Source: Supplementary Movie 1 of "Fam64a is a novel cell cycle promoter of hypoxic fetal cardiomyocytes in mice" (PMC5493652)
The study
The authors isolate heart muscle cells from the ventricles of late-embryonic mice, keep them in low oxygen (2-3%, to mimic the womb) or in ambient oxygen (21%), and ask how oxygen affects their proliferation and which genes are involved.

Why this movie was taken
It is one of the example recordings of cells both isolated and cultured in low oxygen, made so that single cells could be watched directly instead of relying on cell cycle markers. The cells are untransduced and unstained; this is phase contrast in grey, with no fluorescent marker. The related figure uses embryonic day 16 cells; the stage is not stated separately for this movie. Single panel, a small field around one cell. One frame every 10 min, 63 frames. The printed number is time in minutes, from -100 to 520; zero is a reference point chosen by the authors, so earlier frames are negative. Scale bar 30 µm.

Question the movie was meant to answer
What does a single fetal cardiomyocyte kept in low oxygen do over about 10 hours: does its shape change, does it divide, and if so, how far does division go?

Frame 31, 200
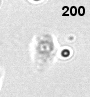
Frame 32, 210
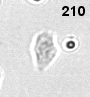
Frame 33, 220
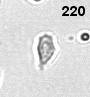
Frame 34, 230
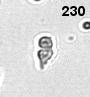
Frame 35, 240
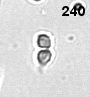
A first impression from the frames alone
Rounding is late and compressed: about 30 min from a spread cell with a probable nucleolus to a visible furrow. Seen: at 200 the cell is flat and spread, with a dark central body in a clear zone. At 210 that body is unrecognisable and the margin is steep; at 220 the body is drawn in; at 230 a furrow crosses it; at 240 the furrow is nearly closed. Known: in many adherent cells rounding starts around prophase and the cell is round through metaphase. Inference: in this cell most visible retraction happens only one or two frames before cleavage, so either mitosis is very short or most of it passes while the cell is still spread. A fetal cardiomyocyte with residual myofibrils and adhesions could delay rounding. The dark body may not be a nucleolus, in which case mitosis began earlier.

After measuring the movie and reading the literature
Fetal heart cell contracts just before dividing
One fetal mouse heart cell stays spread until its nucleus disappears from view, then pulls in and cleaves within about 30 minutes; this looks like ordinary division, since the one fibroblast filmed in the same study follows a similar schedule.

The test that would settle this, a chromosome or nuclear envelope label in this cell, does not exist in the movie. What follows is timing from shape, in one cell.

The observation holds. The round central body, most likely the nucleus, keeps nearly the same image until 200 (correlation 0.75-0.90) and then loses it in one step (0.35). The margin steepens at 210, the cell is contracted at 220 and a furrow crosses it at 230. The footprint falls 33% between 200 and 230. About 40% of the total loss since 70 came earlier, so retraction is concentrated in the last 30 min, not confined to them.

The interpretation is only partly supported. If the lost image marks envelope breakdown, 10-30 min pass from breakdown to furrow and most contraction follows breakdown. An unusually short mitosis is not needed, although prophase before 200 cannot be seen.

Other movies offer a comparison. In 3 of 3 GFP-labelled cells, two cardiomyocytes and one fibroblast, contraction accompanies or follows loss of the nuclear signal. The fibroblast takes 11-33 min from dispersal to cleavage, and the one cardiomyocyte with a clock takes 25-50 min. Late contraction therefore also occurs in the one non-muscle cell available. Movie 2 behaves similarly by eye, and Fig 2a shows another cell going from spread to furrowed in 30 min. In cardiomyocytes the GFP loss may be degradation rather than breakdown, as the authors argue.

Some measurements go the other way. When its GFP disperses, the fibroblast has already lost 28% of its area, the cardiomyocytes only 4-6%. Total loss is 49% against 19% and 21%. This would fit muscle cells being held down longer. The main cell, however, loses 45% overall, close to the fibroblast, and the contours include halo. With one fibroblast, the difference cannot be assigned to cell type. No measurement here tests myofibrils or adhesions. Published live imaging shows neonatal cardiomyocytes losing striation within about 30 min in early prophase.

The paper says that cells round before dividing, names this movie as the clearest example, and plots about 15 min for anaphase to telophase and 35 min for cytokinesis in 8-11 cells. It does not, in what I read, give the interval from nuclear loss to furrow. That number from one cell is the only addition. The finding is real and most likely ordinary. Imaging DNA and membrane every minute in matched cardiomyocytes and fibroblasts would decide whether a lag exists.

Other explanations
1. Rounding delayed by residual myofibrils or adhesions (0.14). For: tail and elongated outline; Fig 6c has a metaphase cardiomyocyte with processes; Movie 5 contracts over 3-4 frames after GFP dispersal, and both GFP cardiomyocytes lose less area than the fibroblast. Against: the main cell's nucleus is still visible at 200, and the fibroblast also contracts late, within two frames. At dispersal the fibroblast has already lost 28% of its area, against 4-6% in the two GFP cardiomyocytes, so a modest lag in cardiomyocytes is not excluded. No myofibril or adhesion test exists here.

2. Abnormally short mitosis (0.04). For: lower bound 10 min. Against: 10-30 min overlaps the fibroblast's 11-33 min and Movie 4-1's 25-50 min. Prophase length cannot be seen.

3. Central body is not the nucleus and mitosis began earlier (0.06). For: low resolution; darkening from about 40. Against: about 18 µm across, stable pattern for 160 min, lost as contraction starts.

4. Focus or debris artefact (below 0.02). Against: the neighbouring speck stays sharp and two lasting daughters follow.

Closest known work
Nearest, opened: PMC5493652 (source). Same movie; reports rounding before division and durations from anaphase onward. Left as new: only the 10-30 min bound from nuclear disappearance to furrow in this one cell, a minor number.
PMC4467976 (opened, passages): live neonatal rat cardiomyocytes lose alpha-actinin striation within 30 min or less in early prophase; disassembly correlates with envelope breakdown. Same: fast change at mitotic entry; differs: sarcomeres, not outline.
PMC8880351 (opened, passages): iPSC cardiomyocytes filmed every 5 min show a rolled-up morphology at anaphase; no rounding delay in the passages read.
PMC7423972 (opened, passages; review): adherent cells round from early prophase, force rising from prometaphase to metaphase. The main cell's steep contraction comes later than early prophase if its nucleus is intact at 200.
PMC5778756 (search abstract only): studies human flat mitotic cells.

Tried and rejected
- Texture area and dark-pixel counts did not follow the footprint; halo and particles count as cell.
- First contour locked onto the nucleus in spread frames and failed in Movie 2; only its frame 33 size is used, where the overlay fits. Replaced by a halo-crest contour around a hand-placed guide, checked on 18 frames. The guide changes at frame 32 and may add to the 200-210 step.
- Circularity did not confirm that the fibroblast becomes a sphere: 0.54, aspect ratio 1.55 at frame 11, because the contour includes a retraction fibre. Its roundness is by eye. Movie 4-1 circularity peaks at 0.66 and aspect ratio stays at 2.04 or more; Movie 5 peaks at 0.64.
- Fibroblast areas before frame 9 scatter widely (21624-30082), so its 49% loss is approximate; Movie 4-1 frame 6 includes a neighbour.
- Movie 3-2 too crowded. Movie 5 has no clock.

